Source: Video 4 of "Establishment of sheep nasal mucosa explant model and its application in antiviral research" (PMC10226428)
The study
The authors cut 8 mm discs of nasal mucosa from 6-month-old lambs, mainly from the inferior nasal concha (respiratory region), and keep them in culture on transwell filters at an air-liquid interface, mucosal surface up, at 37°C and 5% CO2 with daily medium changes. They assess the condition of the explants over time and then use them to study virus and bacteria.

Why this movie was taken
It appears to belong to the set made to check the cilia of explants at different times in culture. For these recordings the explant was folded so that the ciliated surface faced outward, and the fold was filmed with an ordinary light microscope. There is no stain or fluorescent marker; colours are those of transmitted light. Single panel, no labels. The file has no descriptive caption, so the culture day of this clip is unsure, and no infection or treatment is indicated. Magnification, scale and frame interval are not stated.

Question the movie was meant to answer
Is there ciliary movement along the outer edge of the folded explant at this time in culture, and if so, where and how does it look?

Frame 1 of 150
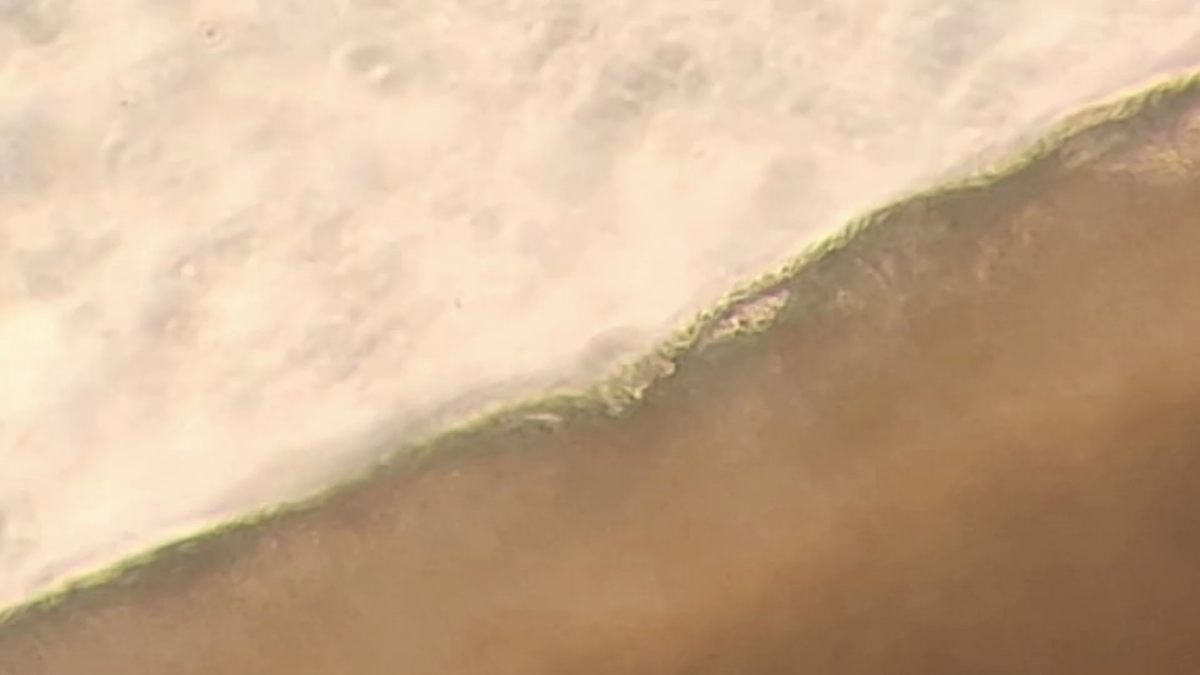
The folded explant presents its respiratory mucosa edge-on, so the apical surface of the epithelium meets the fluid along the crest of the fold. In this type of airway lining, multiciliated cells stand among mucus-secreting goblet cells above basal cells, on a connective tissue layer with glands and vessels. Each multiciliated cell carries a few hundred motile cilia, in which ATP-driven dynein arms slide the microtubule doublets and so bend the shaft. In mammalian airways they beat roughly 10 times a second in coordinated waves, driving mucus and trapped particles along the surface. The movie asks whether that machinery still works after time in culture, which requires living cells, ATP and intact ciliary anchoring.

In this frame the surface is largely continuous: a thin, finely textured border follows the crest, probably cilia with the cell apices and some adherent mucus. The thick tissue beneath blocks the light, so individual cells cannot be resolved. Midway along the fold the border is ragged over a pale pocket, perhaps a small crease, trapped mucus or loosening epithelium. Blurred particles in the fluid, probably mucus or shed cells, could reveal flow. A single frame cannot show beating; that needs the border to change shape while the tissue beneath stays still.

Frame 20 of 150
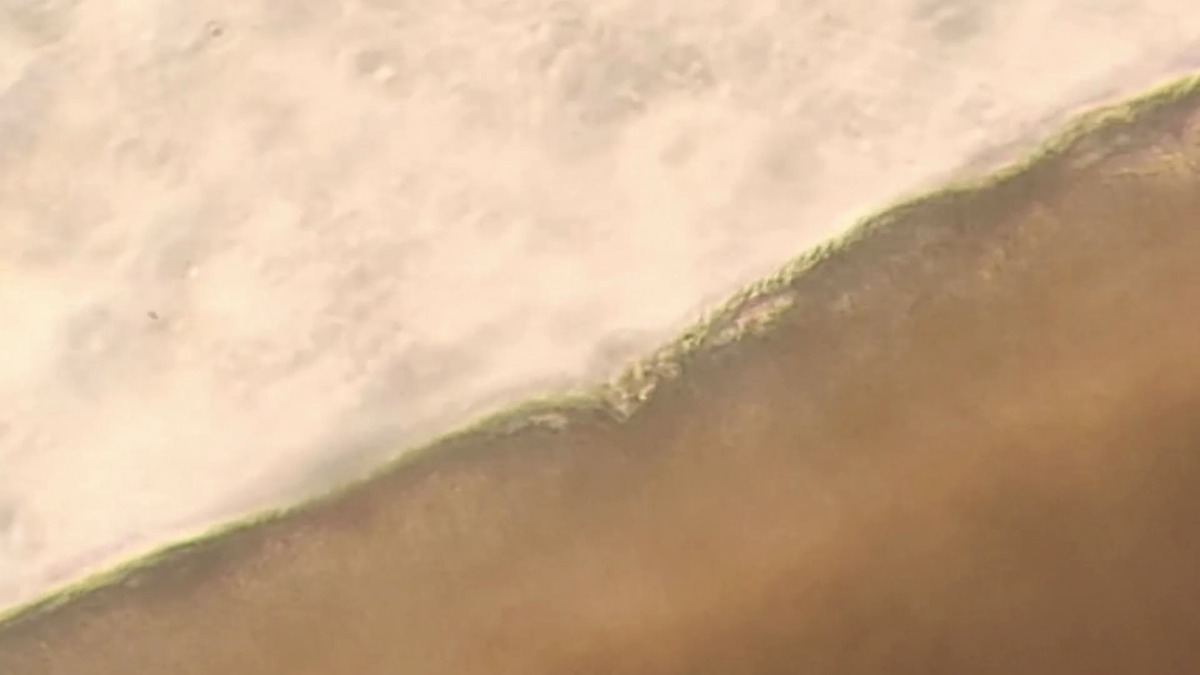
Multiciliated cells along the crest are very probably beating. The fine texture of the apical border is redrawn from one frame to the next, while the crest and the deeper tissue keep the same outline and the settled debris hardly changes. The change is strongest from the ragged stretch to beyond the pale pocket, and the pocket narrows and widens again rather than opening steadily, so the epithelium shows no progressive tearing. Refocusing or compression should disturb sharp debris and tissue as well, so rapid movement confined to the border fits cilia better. Individual strokes and wave direction cannot be resolved. A soft haze just outside the border also shifts, but soft shadows across the whole fluid shift with it, so it says little about stirring.

Most of the blurred bodies in the fluid hold their places, so they are probably settled or stuck debris and poor flow markers. Toward the end of this interval, one small dark speck far from the mucosa advances in fairly even steps along the crest, which shows that the fluid is moving. It is too far out to prove that cilia drive it.

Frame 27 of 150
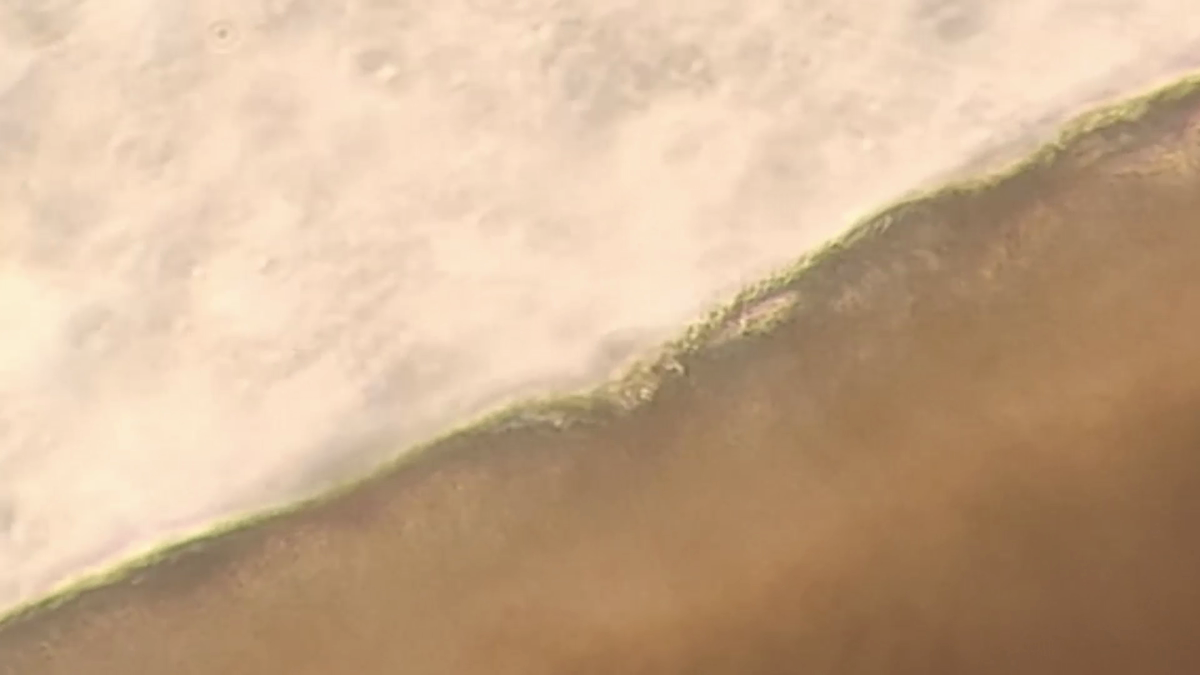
Fluid beyond the mucosa is flowing along the crest. One small dark speck, probably mucus or cell debris, keeps moving in the same direction, nearly parallel to the epithelial border and toward the level of the ragged stretch, while settled bodies beside it hold their places. Its fairly even steps fit carriage by a current better than random Brownian motion. It fades toward the end, probably by leaving focus, so its last positions are less certain. Much nearer the surface, a faint out-of-focus ring enters at the upstream end of the smooth crest and moves the same way, the first sign of transport close to the epithelium.

Multiciliated cells beating in a shared direction could create such a current, since airway cilia push fluid along the surface. The speck travels well away from the border, so convection or drift left from mounting could also carry it. The apical border still changes its fine texture from frame to frame over a stable crest, as beating cilia would make it do, but no stroke can be linked to the flow. The pale pocket persists without progressive tearing.

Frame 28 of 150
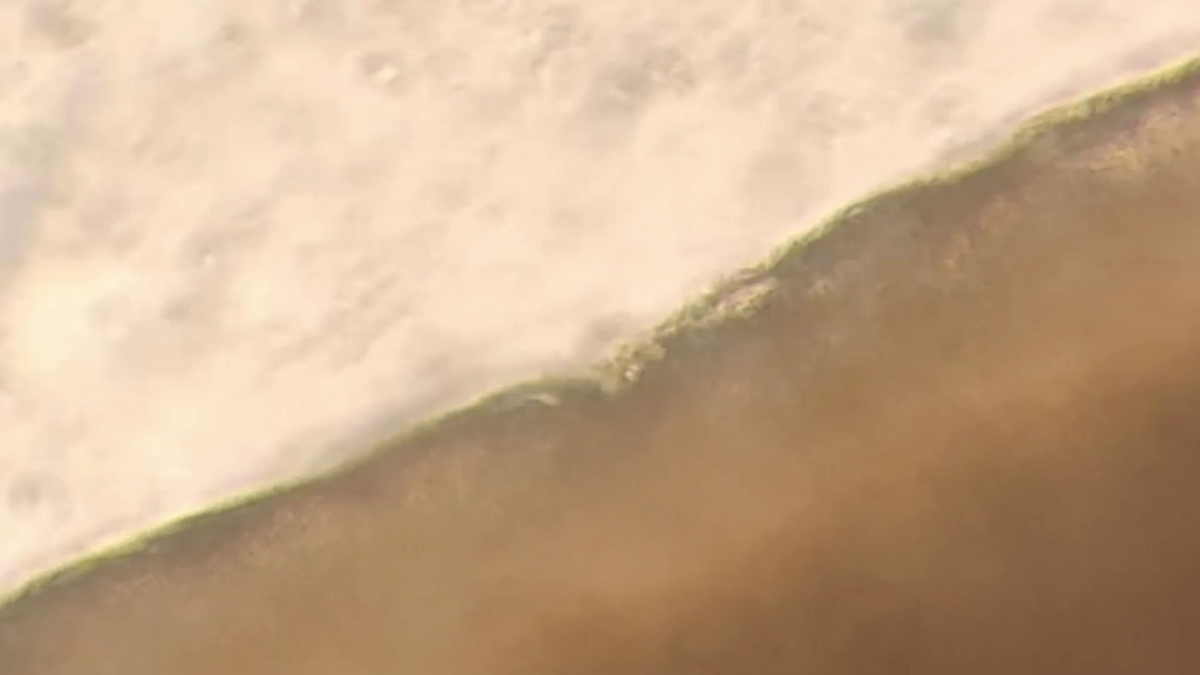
The explant shows no clear biological change over this single step. The mucosa seems to draw together and shift toward the fluid, but settled bodies away from the tissue converge with it, so this is a change in camera scale or focus rather than tissue contraction. Contraction would be expected to distort the mucosa against its surroundings. Nasal mucosa does contain vascular smooth muscle, but that usually shortens over seconds, not within one video frame.

The epithelium keeps its continuous apical border, ragged middle stretch and pale pocket in the same order along the crest, so no cells have visibly detached. The pocket and the fine border texture look softer, but the refocus can explain that, so neither slower beating nor lost cilia can be inferred. The haze just outside the surface persists, consistent with mucus or out-of-focus cilia. Ciliary activity and the earlier current can be neither confirmed nor ruled out across this step.

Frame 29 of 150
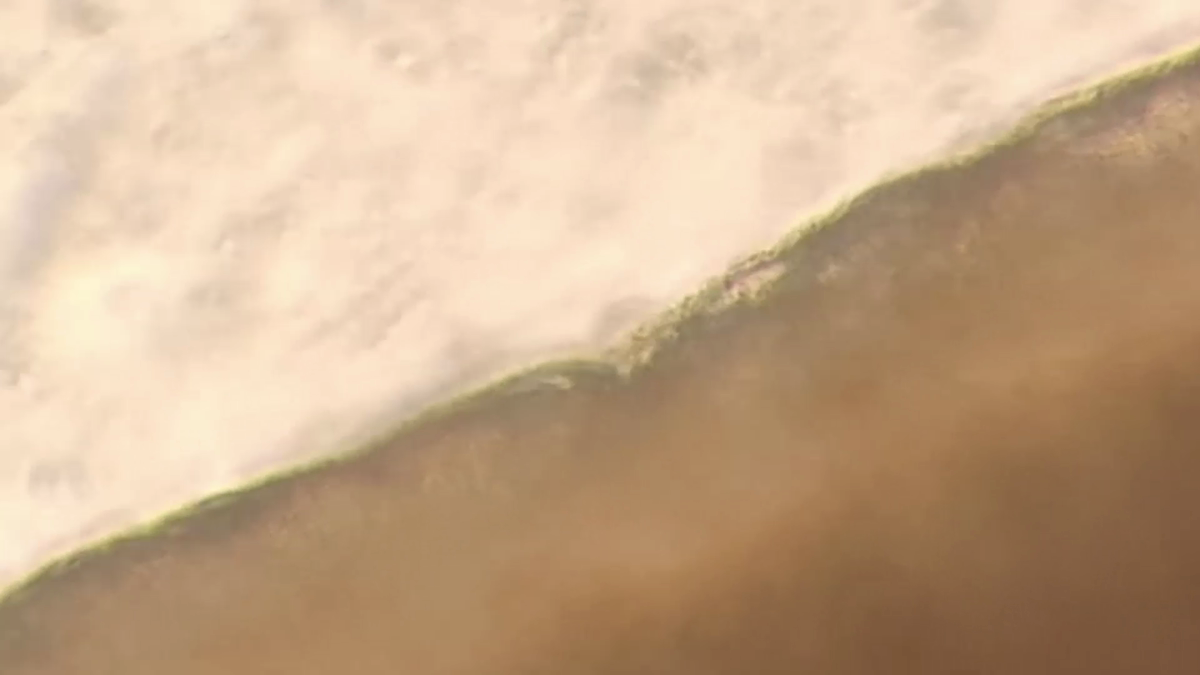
The mucosa shows no clear biological change over this step. The epithelium again draws inward and shifts toward the fluid, but the settled bodies beyond it move with it, and by more at the same end of the fold. This is the continuing change in camera scale and focus, not tissue contraction or transport by cilia.

The apical border stays continuous, with the ragged stretch and its pale pocket in the same order along the crest, so the epithelium is neither tearing nor visibly shedding cells. Thin pale streaks within the border are crisper beside the ragged stretch and farther along the smooth part of the crest. They could be mucus, small gaps between surface layers or cilia caught at a different angle, but refocusing alone could reveal them. The crisper detail supports the earlier view that the softening was optical rather than a loss of cilia. Beating still cannot be judged across this step.

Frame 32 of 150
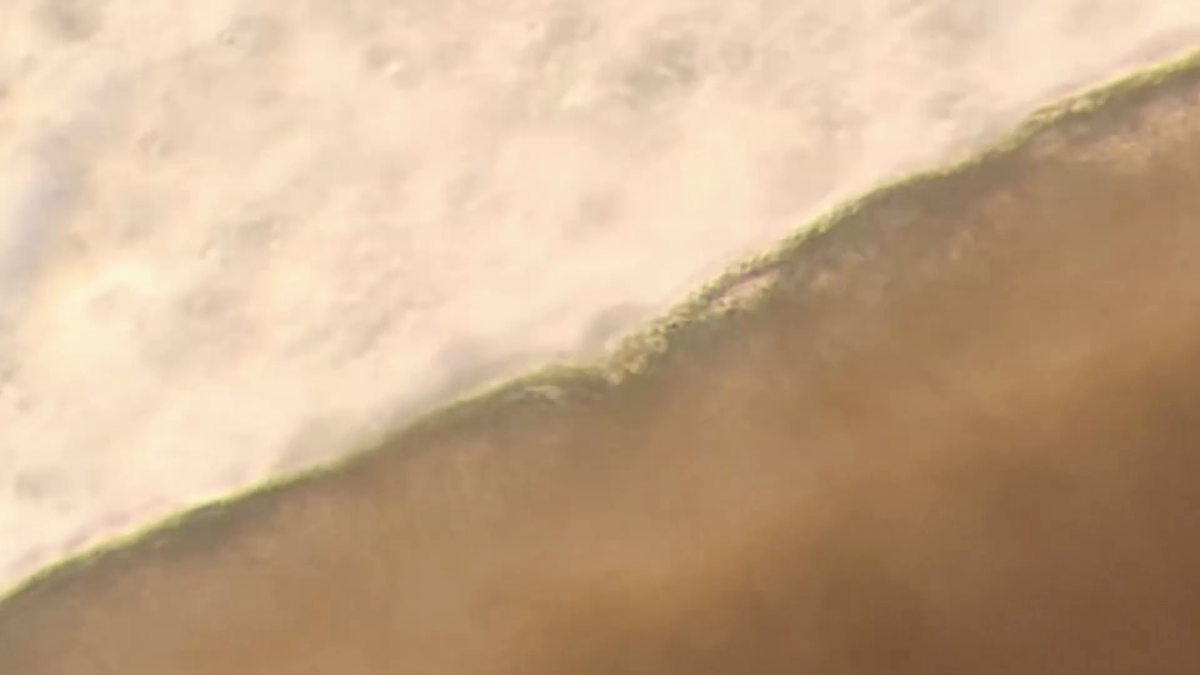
The mucosa holds its form, and the apparent inward draw of the last steps now partly reverses. The epithelium near the ragged stretch slips back along the fold and away from the fluid, while settled bodies beyond it spread outward too. Since debris and tissue move together, this supports a camera scale or focus change over muscle contraction.

The apical border still changes finely. Thin pale streaks in its smooth stretch fade and partly return within these few frames, and the ragged stretch turns more beaded around its persistent pale pocket. Streaks that come and go so quickly fit cilia or mucus shifting position better than fixed gaps between surface layers, although refocusing contributes here. The haze outside the border near the ragged stretch persists and looks slightly denser, perhaps mucus held at the surface. Once the scale change is allowed for, the faint ring beside the smooth crest keeps advancing along it, so transport close to the surface continues through the refocus. No cells visibly detach.

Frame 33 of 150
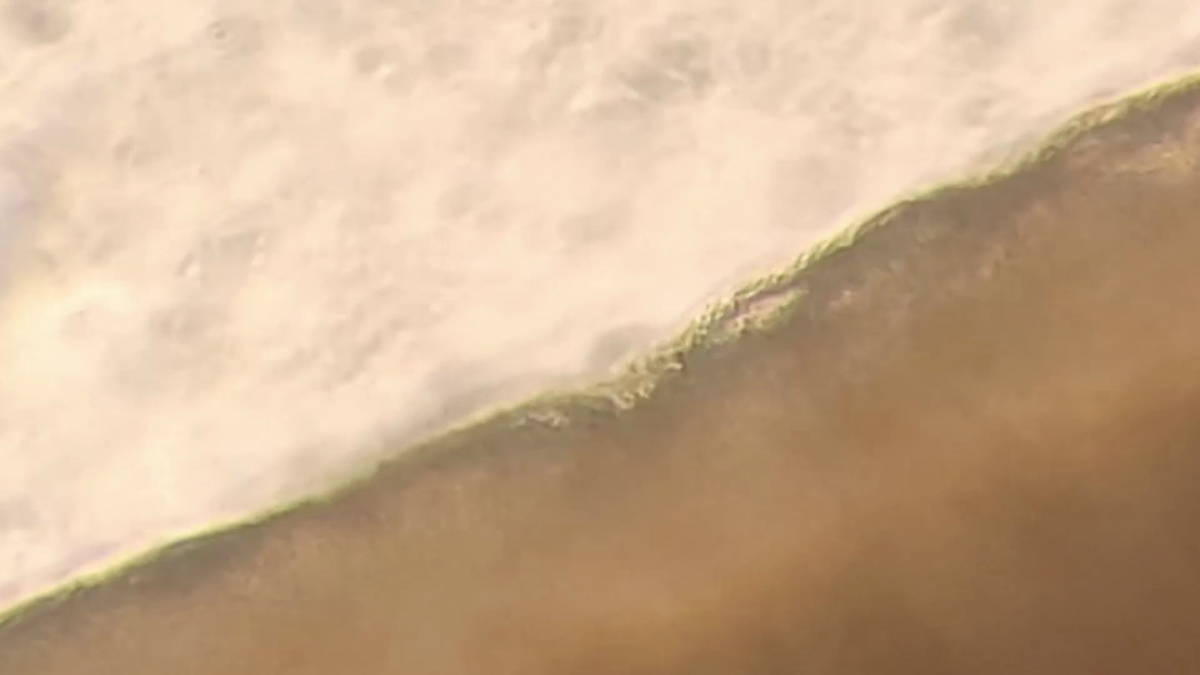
The mucosa shows no clear biological change over this step. The epithelium spreads outward and shifts away from the fluid, but settled bodies spread with it and in step with their position, continuing the reversal seen in the last note. Camera scale and focus explain this better than the tissue relaxing or swelling, which would move the mucosa against its surroundings.

The apical border is now better resolved. Fine oblique ridges appear along the crest on both sides of the pale pocket, and the ragged stretch looks granular rather than blurred. The ridges could be groups of cilia leaning in a shared direction, or small folds of mucus and cell apices; one sharper frame cannot separate these or show a stroke. Their return with focus weakens my earlier preference for moving cilia or mucus as the cause of the fading streaks. The pocket and outer haze persist, and no cells visibly detach.

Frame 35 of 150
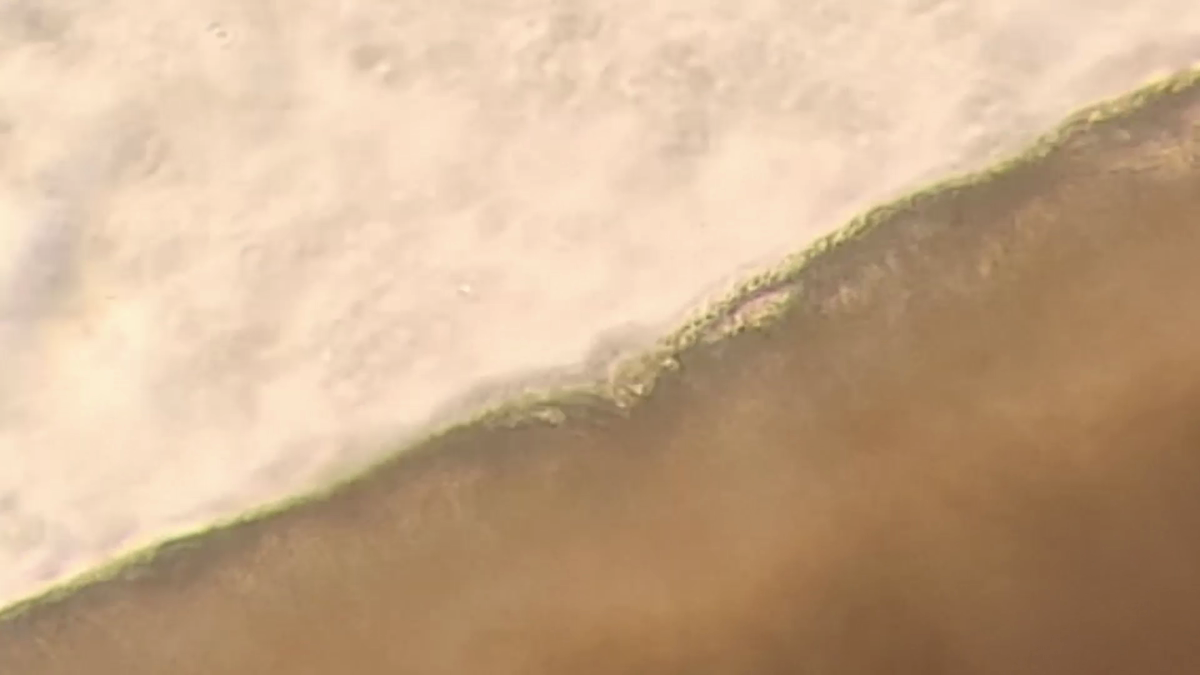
Material close to the mucosa is still being carried along it: the faint, out-of-focus ring beside the smooth crest advances toward the ragged stretch, as expected if cilia push the fluid next to them. Farther out, a large, blurred body moves into view toward the tissue, but soft shadows across the whole fluid shift the same way in the same frames while settled debris and epithelium stay nearly still. It therefore belongs to a layer outside the plane of focus, probably shaken with the camera or optics, and does not report flow. Two small bright bodies hold still and then vanish, more likely through loss of focus than transport.

The haze outside the ragged stretch now shows a clearer rounded outline hugging the border, which favours mucus or loosened surface material over scattered cilia, though refocusing may have revealed it. The epithelium stays continuous and its pale pocket persists. The oblique ridges now look more beaded; this short stretch alone cannot separate moving cilia from focus.

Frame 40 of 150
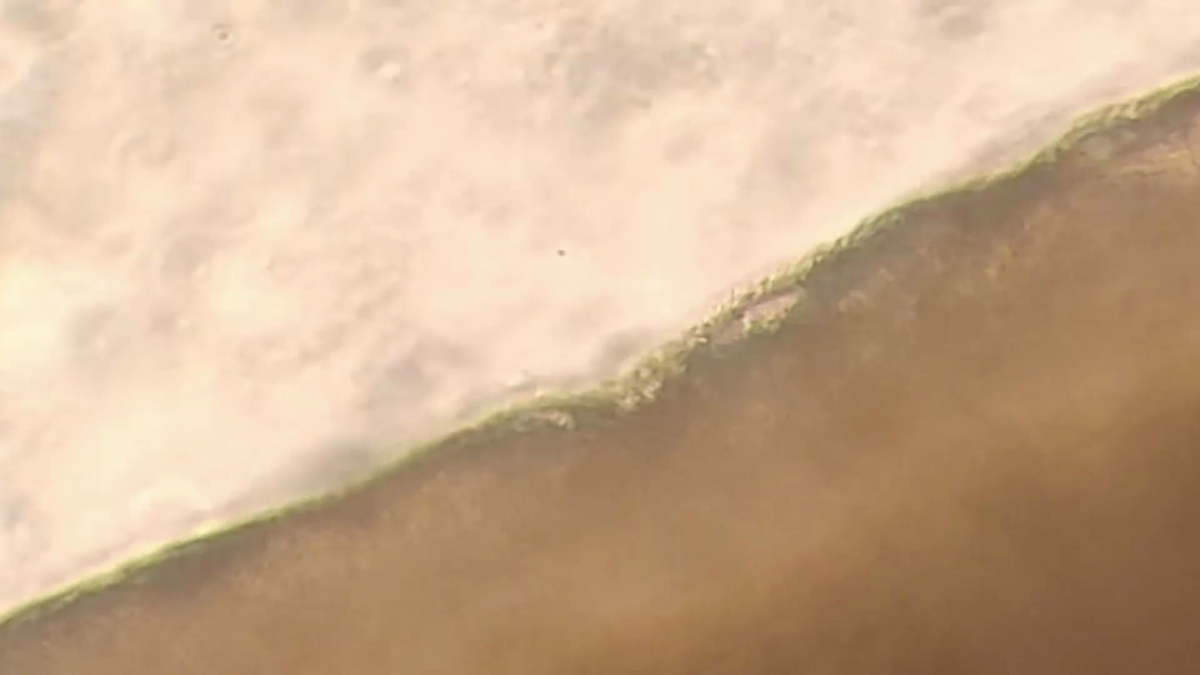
Fluid along the mucosa is carrying material steadily in one direction, both near the epithelium and away from it. Well out from the surface, a bright speck and, after a short gap, a dark speck fall on one nearly even path parallel to the apical border, heading past the level of the ragged stretch. They are probably one piece of mucus or debris whose contrast flips as it passes through focus. Close to the smooth crest, two faint out-of-focus rings, perhaps shed cells or mucus droplets, follow each other the same way. Such travel beside nearly still settled bodies fits a current better than Brownian motion, and a shared effective stroke of multiciliated cells could produce it.

The large blurred body backs out of view while soft shadows shift across the fluid, including those beside the smooth crest and the ragged stretch. This fits movement of an out-of-focus layer, so it is evidence neither for recirculation nor for loss of the haze.

The epithelium keeps its outline and pale pocket, and the border texture keeps changing from frame to frame. Individual strokes are not resolved.

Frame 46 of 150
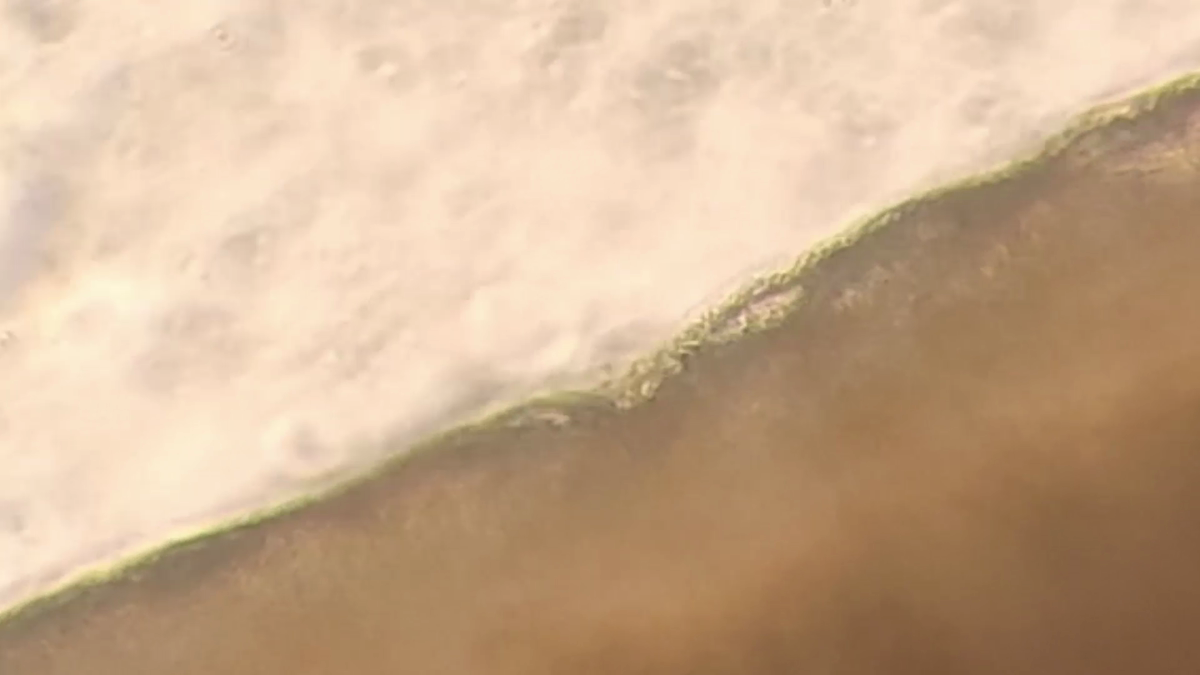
Fluid keeps flowing along the crest, and bodies close to the mucosa are now clearly part of that flow. A rounded, ringed body beside the smooth crest advances in every frame toward the ragged stretch, while a larger and more blurred ring ahead of it nears the ragged stretch. They are probably shed cells or mucus droplets passing through focus. The dark speck farther out also advances, roughly parallel to the apical border, then fades, probably by leaving focus. The ringed body covers more ground per frame than the speck, which favours multiciliated cells driving the fluid from the surface, although depths are unknown.

The large blurred body comes back into view together with soft shadows across the fluid, including those beside the smooth crest. The shared sway points to an out-of-focus layer or the camera, so these shadows do not show stirring near the cilia.

The epithelium stays continuous. Its pale pocket persists with a slightly more granular interior, a change focus could explain. The apical border still flickers, strongest from the ragged stretch onward, but no single stroke is resolved.

